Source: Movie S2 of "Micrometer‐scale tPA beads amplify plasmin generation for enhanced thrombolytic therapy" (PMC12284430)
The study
The authors attach the clot-dissolving drug tPA to 0.1 or 1 µm beads and compare them with free tPA, in fibrin gels and in a mouse model of ischemic stroke.

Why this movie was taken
It shows the free tPA treatment in a living, anaesthetised male C57BL/6J mouse. A thrombus was made in a branch of the middle cerebral artery by injecting Rose Bengal and thrombin and lighting the vessel at 530 nm for 10 min. A 350 mU bolus of free tPA was given through the tail vein. Two-photon imaging is through a cranial window. Rhodamine 6G labels blood cells; the heat-map colours show intensity, brighter meaning higher cell density within the thrombus. Single panel; printed clock (minutes:seconds) runs 00:00 to 04:58, about 1 s per distinct frame. The time of injection relative to 00:00 is not stated.

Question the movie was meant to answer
Does the thrombus change after free tPA, and if so where, when and how?

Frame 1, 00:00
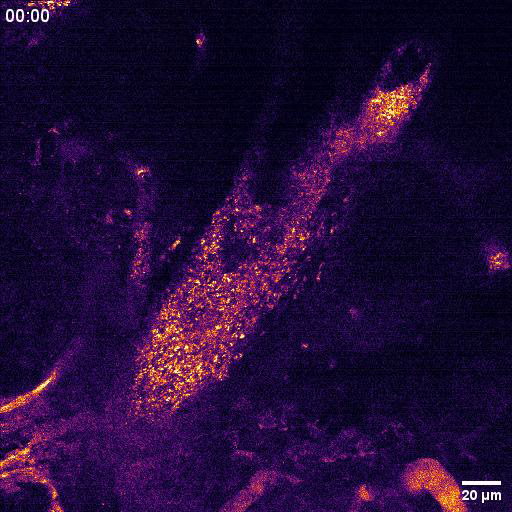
The thrombus fills a forked branch of the middle cerebral artery, and the question is whether free tPA can take it apart. Rose Bengal excited by light generates reactive oxygen that injures endothelium and recruits platelets, while the added thrombin activates platelets and converts fibrinogen to fibrin, which binds the cells together. Known from other work, tPA bound to fibrin converts plasminogen to plasmin, which cuts that mesh; PAI-1 and tight platelet packing oppose it. Free tPA must also reach the clot, which is hard where blocked flow leaves mainly diffusion and slow permeation.

At 00:00 the thrombus looks substantial and uneven. Rhodamine 6G resolves tightly packed, platelet-sized grains through the wide trunk, most densely at the end away from the fork. Packing is looser toward the fork, where a cell-poor pocket lies, and one arm leads through a dimmer stretch to a second dense plug bordered by a dark space. That space and the pocket could be fluid-filled lumen, or fibrin, which this dye does not report. The sharp grains suggest cells held in place, whereas smoother signal in neighbouring vessels probably comes from moving blood. One frame cannot establish flow, its direction, or whether lysis has already begun.

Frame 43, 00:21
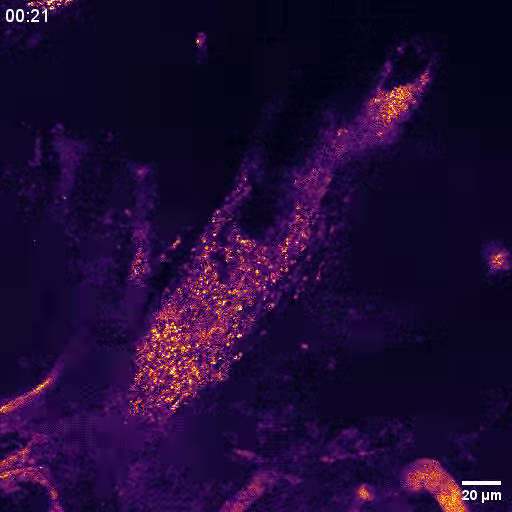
The thrombus is rearranging where the trunk meets the fork, while its bulk stays in place. The cells bridging the two arms slide into the trunk at about 0.5 µm/s, so within about 10 s they occupy much of the former cell-poor pocket and leave a clear notch behind them; a few drop out of view near 00:07. The pocket is only partly open again by 00:21. One arm is reduced to a thin strand of cells, and the fork side of the trunk looks more sparsely packed. Grains sliding together argue against a rigid fibrin plug at the pocket and correct my earlier inference that sharp grains mean cells held in place, at least here.

Loosely attached platelets are probably being pushed inward by residual flow or pressure. Early plasmin action could weaken their tethers, but unstable outer layers also move and shed without tPA. The surrounding tissue stays still, so sideways drift is not the cause; a slight focal change could still contribute, because neighbouring vessels dim. The trunk's own grains move at only 0.1 µm/s or less, and the second plug persists with modest dimming, so no channel has clearly opened.

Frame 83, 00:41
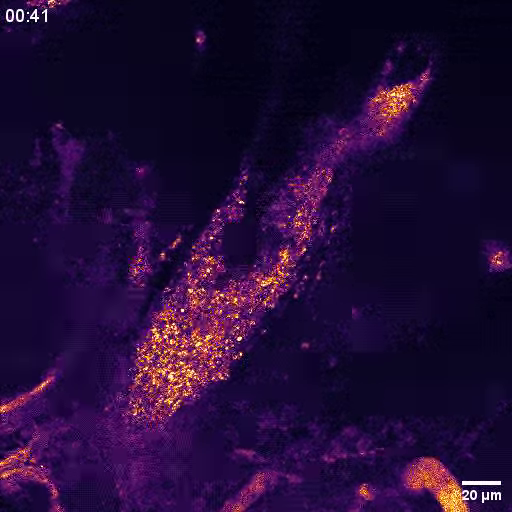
The thrombus is drawing back from the fork and packing more tightly in the trunk, so this looks more like consolidation than dissolution. The cell-poor pocket opens into the notch at about 00:31. By 00:35 the cells present a fairly smooth front across the trunk, and by 00:41 the notch reaches roughly 15-20 µm deeper than at 00:21. That merging favours soft, fluid-filled space over dense fibrin in the pocket.

Grains on the trunk's fork side slide toward its far end at about 0.3 µm/s, those in mid-trunk at about 0.1 and those at the far end hardly at all, so the clot is being compressed along its length. Residual flow or pressure could press the cells inward, or platelet actomyosin could pull them together through fibrin; some may also have washed away. The extra brightness at 00:41 is not evidence of crowding by itself, because neighbouring vessels and tissue brighten by a similar 10-20%. The thin arm regains a cellular link with the trunk by 00:41, and the second plug persists. Plasmin could be loosening the fork edge, but the movie shows neither net lysis nor a through-channel yet.

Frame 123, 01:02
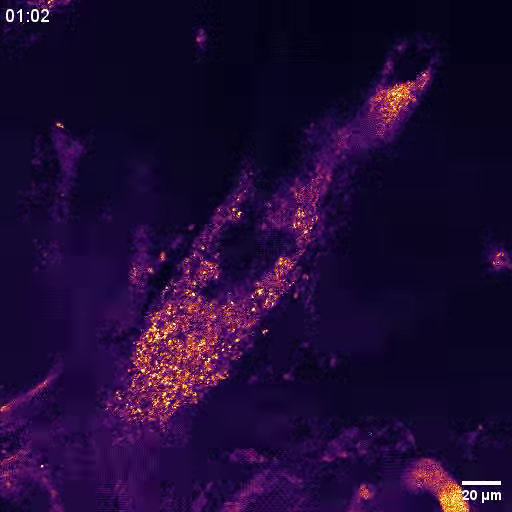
The thrombus keeps sliding inward from its fork-facing edge, so the deepening notch is mainly compaction and not cells being shed. Grains on the trunk's fork side move toward the far end at about 0.2 µm/s, those in mid-trunk at about 0.14 and those at the far end at under 0.1, continuing the consolidation I described. The notch floor follows the grains for about 5 µm and cuts deeper, roughly 10 µm, along the base of the thin arm, mostly by about 00:52. A small cluster of cells stays at that base, now joined to the trunk only by a narrow, sparse bridge.

The visible border at the trunk's far end advances by a few micrometres, as a compressed mass would when pushed from the fork side. Residual flow or pressure could supply that push, or platelets could be contracting; plasmin-weakened tethers would make sliding easier, but that is a guess. The fork side and the other arm look dimmer by 01:02, yet neighbouring vessels and tissue dim by a similar 10-20%, so the fading is no sign of cell loss.

The second plug remains compact, and no open path through the trunk is visible. Nothing here requires erosion by tPA.

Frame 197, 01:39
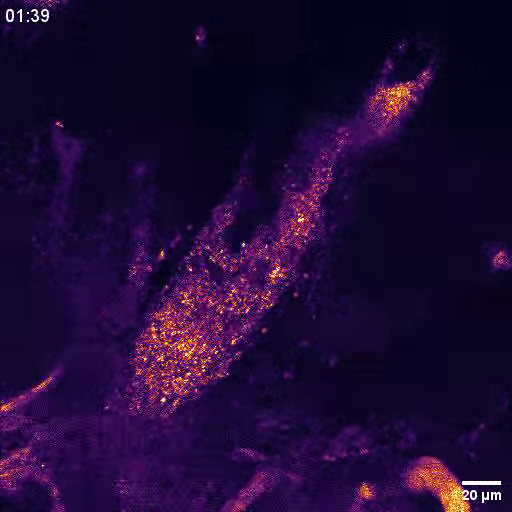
The thrombus is refilling the notch at the fork with cells that slide in from the arms, so the notch is not a lasting loss. The gap first stays open; by about 01:21 a sparse bridge of cells joins the two arms and encloses a pocket. From 01:27 the bridge gains cells and moves toward the trunk at about 0.3-0.45 µm/s, roughly 15 µm in all, until by 01:39 only small gaps remain. The trunk's fork side creeps the same way at only 0.1-0.2 µm/s, so the bridge catches up with it.

This is the same inward drift that deepened the notch. Loosely held platelets are probably being pushed against the trunk by residual flow or pressure, though new platelets may also be sticking to its thrombin-rich surface. Some of the bridge could first have entered from another depth, but its later approach is movement within the plane.

The outer thin arm fades as the bridge approaches, while the other arm becomes more granular, which fits redistribution of cells. The trunk core and second plug remain dense, showing no sustained tPA effect yet.

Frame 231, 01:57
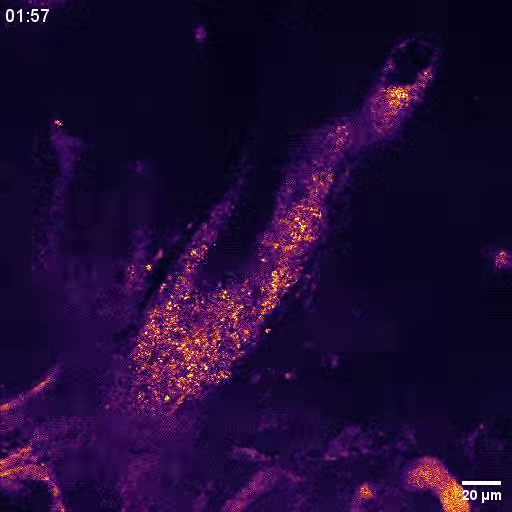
The thrombus loses the newly formed bridge at the fork within about 4 s, so that refilling was temporary and the cells in it were not firmly bound. The bridge breaks in its middle; one part draws toward the thicker arm and the rest closes against the trunk. The notch reopens by 01:43 and stays open, although its floor and the base of the thin arm still shift: the base thickens around 01:48, then narrows again by 01:57. So rapid a break weakens my suggestion that new platelets were sticking there. Loose aggregates probably move with residual flow or pressure.

Deeper in, the trunk's sparser fork side fills with grains, and density is more even by 01:57. The grains there move inward from the fork at about 0.25 µm/s, while those at the far end move slightly the other way, so cells are converging on the trunk and are not spreading out from its packed end. The movement comes partly in jerks, with a jump of about 2 µm back toward the fork near 01:44, as when a stuck mass slips.

The second plug changes more: its dense granular part roughly halves in area as it shrinks toward the dark space, leaving smoother, dimmer signal on the trunk side. That could be early loosening, but focus is an alternative, and no channel is open.

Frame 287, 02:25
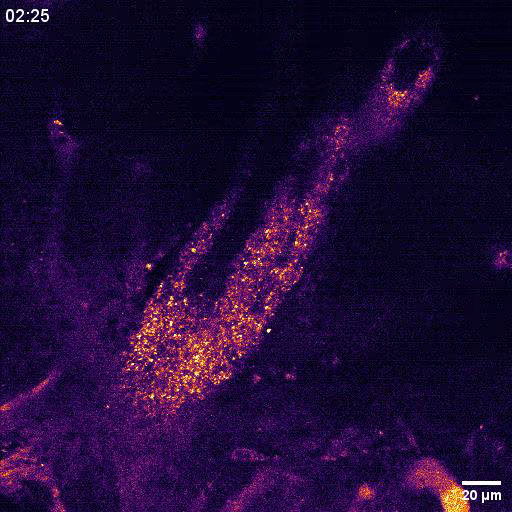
The thrombus is feeding cells down its thicker arm toward the trunk, so the arm's base fills while the stretch nearer the second plug empties. The base first thins to a strand about 10-15 µm wide and partly separates from the trunk's cells by 02:01. From about 02:11 grains build up along its notch-facing side; a clump stands out by 02:16 with a gap behind it, then largely merges by 02:21, leaving the base about 30 µm wide and the notch narrower.

Grains in the middle of the arm slide trunkward at up to about 0.8 µm/s while neighbouring tissue stays still, so most of this gain is transfer along the vessel and not new platelet capture, though some cells could have entered from another depth. Residual flow or pressure directed from the second plug toward the trunk would explain the direction, but the movie does not report flow. The trunk stays dense and first shifts slightly toward the arm, so the two masses meet.

The plug's grains continue retreating to a small rim beside the dark space, leaving smooth, dim signal behind. This strengthens the case for local loosening, possibly by plasmin, but establishes neither flow nor a tPA effect.

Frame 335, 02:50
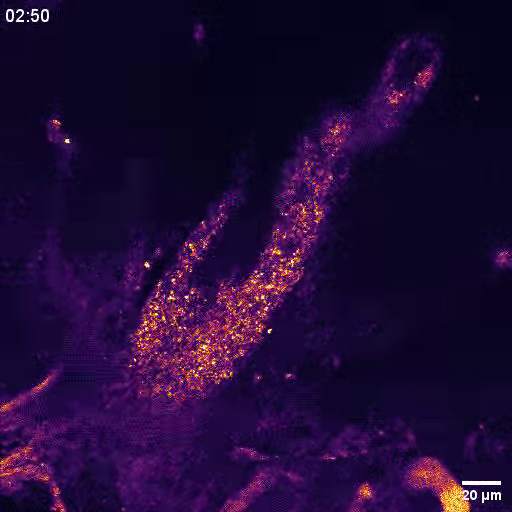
The thrombus drives its thicker arm into the trunk and then springs back, so much of the cell gain I described at 02:25 was not firmly anchored. By 02:29 a cleft splits the arm into a blunt, notch-facing lobe still rooted in the trunk and a thin strand along the opposite side. Grains in both the arm and the trunk's fork side slide toward the trunk's far end at about 0.7-1.2 µm/s, carrying the lobe roughly 8 µm before the motion stops abruptly near 02:33. Within about 3 s cells fill the cleft, the arm is again one column, and by 02:38 the notch is about 10-15 µm wider.

The trunk now reverses: its grains move back toward the fork at about 0.4 µm/s, fastest on the fork side and slowest at the far end, as a compressed elastic mass would expand when the load falls. A drop in residual flow or pressure is the likeliest trigger. Such recoil suggests that platelet contacts or fibrin still hold the trunk together, although attachment between arm and trunk is weak.

From about 02:42 cells fill out the formerly sparse stretch toward the second plug, roughly doubling its cell-occupied width by 02:50. The second plug's rim breaks into two small clusters, which still fits local loosening. The trunk stays densely packed, so redistribution outweighs any clear lysis.

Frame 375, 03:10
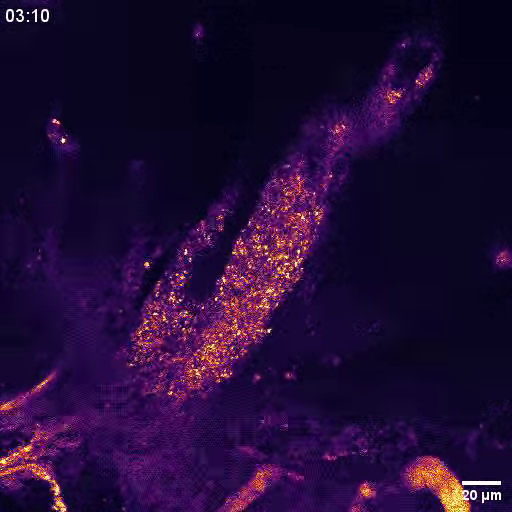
The thrombus is expanding again in the thicker arm while its trunk thins, so cells are being redistributed more than dissolved. The arm changes little until about 03:00; then densely packed grains advance across the notch, widening it from roughly 20 to 35 µm by 03:10 and leaving only a narrow slot beside the thin arm. Its outer edge stays put, probably against the vessel wall, so the growth is one-sided.

Cells retreat from the stretch toward the second plug, leaving the mass blunt-ended with a thin strand beyond, and the thin arm and its base become sparser. The far end of the trunk also loses distinct grains. The grains that remain there barely move, at about 0.05 µm/s, so this is fading or loss in place, not withdrawal of the mass. Trunkward creep of the arm, about 0.1-0.2 µm/s, supplies part of its new width, but too slowly for all of it. Platelet capture or cells rising from another depth could add the rest, and neighbouring vessels and tissue brighten by roughly 5-15%, so a focal or signal change may contribute.

The second plug's two clusters persist, so its apparent loosening has stalled. No channel opens. Plasmin acting at the trunk's far end would fit the fading there, but so would a tilt of the clot out of the plane.

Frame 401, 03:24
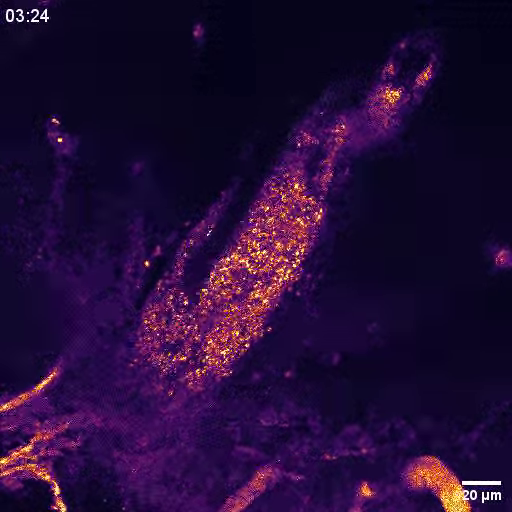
The thrombus keeps its thicker arm tightly packed, so the gain I described at 03:10 persists rather than washing out within seconds. Beside the notch, the arm widens by only a few micrometres more while its opposite edge stays put. Its grains and those of the trunk slide toward the trunk's far end again, at about 0.1-0.15 µm/s and up to about 0.35 µm/s along the notch side, so the inward push has resumed. Cells flicker in and out of the notch floor, leaving a narrower slot by 03:24. The thin arm meanwhile loses most of its distinct grains and becomes a dim strand, although neighbouring vessels brighten by about 10%, so its fading is unlikely to be a general signal loss.

Deeper in, a sparse seam separates the thin arm's base from the dense column. The column slides faster along its notch side than at its wall side, which suggests that the clot moves as semi-independent aggregates, probably held within by platelet contacts and fibrin. Plasmin could weaken such a seam, but pressure could part it alone.

Cells also become clearer along the strand toward the second plug, and the plug's inner cluster brightens by more than the field does. That argues against progressive loosening there; no channel or net lysis appears.

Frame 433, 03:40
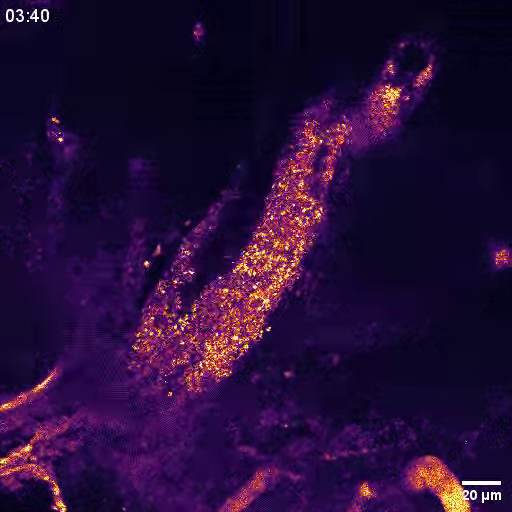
The thrombus is being pulled two ways along the vessel, so its thicker arm becomes narrower and longer without clear dissolution. Its middle slims by about 5-6 µm, from roughly 33 to 27 µm, on the notch-facing side, mostly between 03:32 and 03:37, while dense grains extend some 25-30 µm toward the second plug. Grains in this leading part move toward the plug, those in the middle stand still, and those in the trunk slide toward its far end at about 0.25 µm/s. The widening I called persistent at 03:24 was therefore temporary.

Cells at the fork also rearrange. By 03:29 grains along the thin arm's base enclose a small pocket; by 03:34 cells fill it and join the two arms; by 03:37 that bridge has opened again, leaving a broad shoulder at the thicker arm's base. The cells at the thin arm's base slide trunkward at about 0.5 µm/s during this exchange. Residual flow or pressure probably deforms these loosely joined aggregates; plasmin-weakened fibrin could make them easier to move, but that remains a guess. Neighbouring vessels stay fairly steady, although cells could still cross the focal plane.

The second plug regains granular signal on its trunk side, further weakening the case for progressive loosening. The middle of the trunk remains packed, and no through-channel is visible.

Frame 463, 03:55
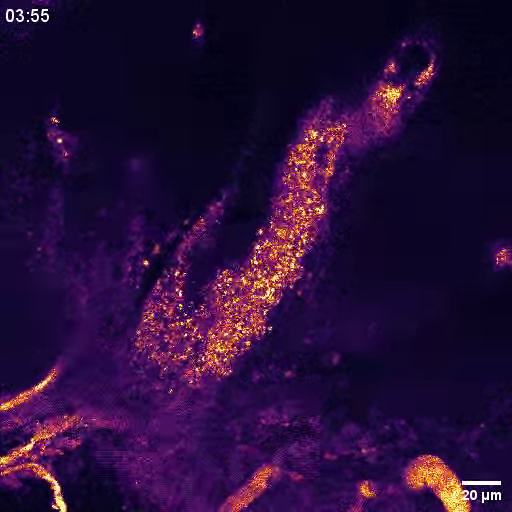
The thrombus reverses and moves toward the second plug, with trunk and thicker arm sliding together at about 0.2-0.4 µm/s, some 5 µm in this interval. A mass that moves this far without coming apart is still coherent along that column. Its fork side behaves differently, filling the notch and then emptying it again. Cells advance roughly 15-20 µm to form an almost flat front across both arms by 03:45, and most of that front goes within about 1 s. A wedge has reopened by 03:47 and deepens more slowly to about its original depth by 03:55, leaving cells as a lobe at the thin arm's base and a blunt shoulder on the thicker arm.

A similar filling occurred at 03:34, about 11 s earlier. In other work cerebral arteries of anaesthetised mice show vasomotion near 0.1 Hz [PMC12285523], so pulsing wall or pressure changes are a possible driver, but two cycles prove no rhythm, and a small focal change remains possible. This reversibility argues against progressive plasmin erosion here.

The thicker arm keeps its extension toward the second plug. The plug's trunk side turns smooth again, so its granular recovery at 03:40 was temporary. The packed core persists, with no visible channel.

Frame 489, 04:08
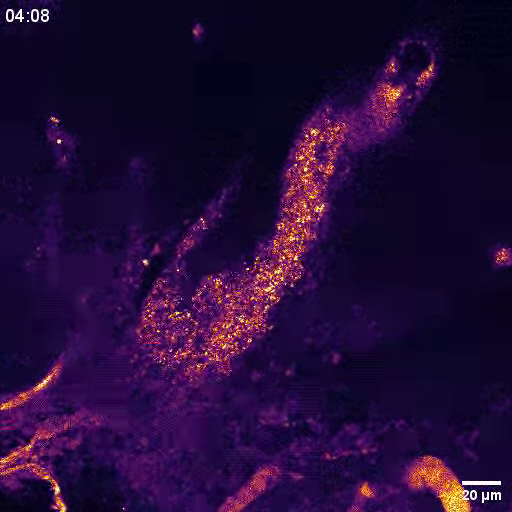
The thrombus stretches its thicker arm further toward the second plug while its base bulges into the notch. The arm's grains still move toward the plug, at about 0.2 µm/s or roughly 3 µm in all, and its middle narrows from about 25 to 17 µm, again from the notch-facing side. The shoulder at its base becomes a rounded lobe reaching roughly 10 µm farther toward the thin arm by 04:08. The notch is left as a curved slot, and the thin arm keeps only a sparse link to its base.

A mass drawn out along the vessel thins as it lengthens, so pressure or residual flow pushing the column toward the plug could explain much of the slimming; the lobe is probably loose cells left bulging at the fork. Lost cells remain possible, because the area covered by cells in this plane also falls, though some neighbouring vessels dim too. The notch does not fully refill about 11 s after 03:45, which weakens the vasomotion rhythm I suggested.

The second plug's inner cluster and the trunk dim modestly, and focus or signal level may contribute. The thicker arm keeps its extension, with no visible channel or clear net lysis.

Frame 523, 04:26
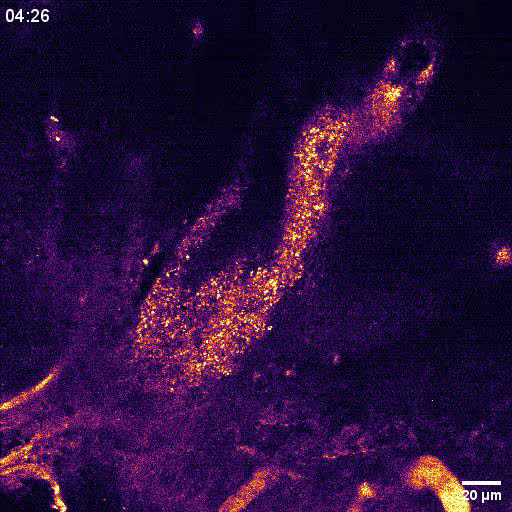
The thrombus fills its notch again by pushing the base of the thicker arm sideways, as a soft mass would, with no sign of dissolving there. The notch is an open wedge until about 04:14; the lobe then swells toward the thin arm, closes most of the gap by 04:20, and holds a sloping front across both arms through 04:26. Just beyond the swelling, the thicker arm narrows from roughly 20-25 to 12 µm, again from the notch-facing side, which fits cells sliding back toward the fork, though new cells or a focal shift could contribute. A sparse seam still marks where the two bases meet, so they touch without clearly fusing.

This filling lasts longer than the earlier ones and comes about 35 s after 03:45, so irregular flow or pressure now seems likelier than a steady vasomotion rhythm. The thin arm regains some grains by 04:26. The second plug's inner cluster persists and the trunk stays filled, so the modest dimming at 04:08 was not progressive loss. No channel is visible.

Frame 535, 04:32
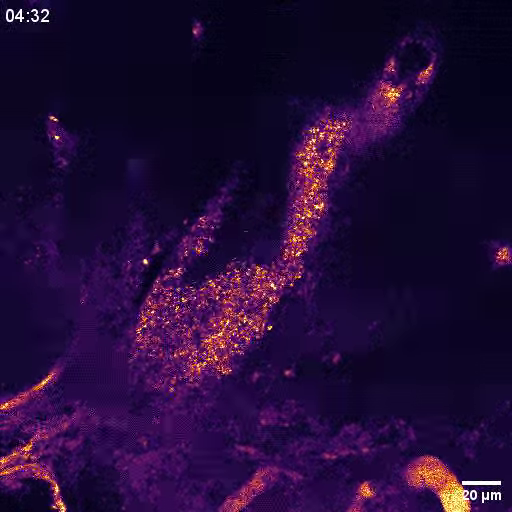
The thrombus closes the seam between the bases of its two arms, so its fork side now forms one continuous granular front. The seam first opens into a narrow cleft about 04:28, then cells fill it within roughly 1-2 s. By 04:30 an almost unbroken slope of grains spans the fork, and it is still there at 04:32. At 04:26 I saw the bases touch without clearly fusing; they now look continuous, although a shared outline does not prove that platelets have bonded.

The speed favours loose aggregates being pressed together by residual flow or pressure over new fibrin formation or steady platelet capture. Neighbouring vessels keep their shape, but cells entering from another depth remain possible. Grains also collect on the notch-facing side of the thin arm while its outer end fades, which fits local redistribution.

The thicker arm keeps its narrow neck and packed column, and the second plug's inner cluster persists. The notch has been mostly filled since about 04:20, the opposite of progressive erosion, and no channel is visible.

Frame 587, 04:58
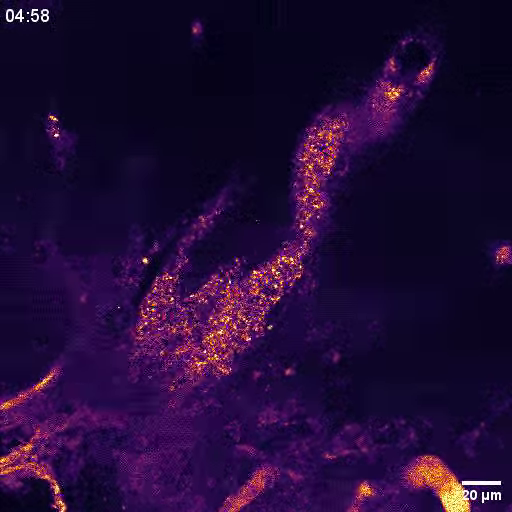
The thrombus parts again along the seam between its two arms, so the continuous front at 04:32 was contact between loose aggregates, not lasting fusion. A cleft opens by 04:36 and widens by 04:41; cells partly fill it around 04:45, then it reopens and persists through 04:58. The thin arm loses its notch-facing grains early and remains a narrow strand. The thicker arm tapers later, by 04:54-04:58, and its neck shifts roughly 10 µm toward the second plug. Grains in the arm slide the other way, toward the trunk, at about 0.1-0.25 µm/s, and broaden its base, so the neck forms where the arm is drained of cells. Residual flow or pressure probably deforms weakly joined masses; neighbouring vessels stay steady, though out-of-plane movement remains possible.

The second plug's inner cluster persists but dims. As the recording ends, the trunk's middle and a thinned thicker arm are still packed and no channel has opened. The fork notch, the faded far end of the trunk and the second plug's reduced granular area may reflect local loosening, but without the injection time or an untreated comparison, none can be assigned to tPA.

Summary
Platelets and fibrin block a forked cerebral artery branch. Known from other work, tPA on fibrin makes plasmin, which cuts the mesh holding the cells. Here the thrombus mainly changes shape by sliding as a soft, divided mass, while surrounding tissue stays still. For about the first 2.5 min, cells at the fork, then in the thicker arm, slide toward the trunk's far end, typically at 0.1-0.5 µm/s and at about 1 µm/s just before 02:33, while the far end hardly moves. This compaction opens and deepens the notch. The trunk then recoils toward the fork, slides inward again from 03:10 to 03:40, and shifts with the thicker arm toward the second plug until about 04:08. Bridges across the notch at 01:39, 03:34, 03:45 and 04:20-04:32 always reverse, so these are probably loose aggregates moved by residual flow or pressure.

The thicker arm fills by 03:10, stretches toward the second plug by 03:55, and keeps a narrow neck at 04:58. The trunk's far end fades, mostly between 02:50 and 03:24: its visible border retreats about 20 µm overall, but grains there shift only about 5 µm. The second plug loses most of its bright granular area by 02:33, partly recovers by 03:40, and is small again at the end. No channel opens.

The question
The movie answers partly. The thrombus changes within 21 s, fastest at the fork. Slower changes last: a deep notch, a faded trunk end, a smaller second plug and a cell-filled arm. Redistribution is clear; net lysis is not. The cell-covered area in this plane ends near its starting value, but neighbouring tissue brightens meanwhile, and scaling to it leaves about a third less, lost mostly after 03:40. A modest late loss is therefore possible, and one plane cannot give clot volume. In the companion movie with tPA-coated beads the clot loses most of its signal by about 01:35, although cells later return; nothing like that happens here. Limited lysis by free tPA over five minutes would fit, as platelet-rich clots resisted tPA in rats [PMC4318170]. Without the injection time, an untreated thrombus or a fibrin label, no change can be assigned to tPA. The uncertain file match adds caution.

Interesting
1. The clot compresses, slips in jerks and recoils (00:21-01:02, 01:44, 02:33). Changing pressure on an elastic mass with weak wall attachment could explain this; platelet contraction could add to the compaction but less easily to the recoil. I am confident of the movement, not its cause. Fast volume imaging with wall and fibrin labels, blood pressure recording and myosin inhibition would test it.

2. The trunk's far end fades while its remaining grains barely move (02:50-03:24), as the thicker arm fills. Bulk displacement alone cannot explain the fading; cells may have been lost, lysed free or tilted out of the plane. I am moderately confident. Volume imaging with a dextran flow tracer could separate these.

3. The second plug loses grains but leaves smooth signal (02:25). Rhodamine 6G can accumulate in energised mitochondria, so platelets may have depolarised or become procoagulant rather than left; focus could also explain it. I have low confidence, especially as grains partly return. A potential-independent platelet label, a mitochondrial potential dye and annexin V would test it.

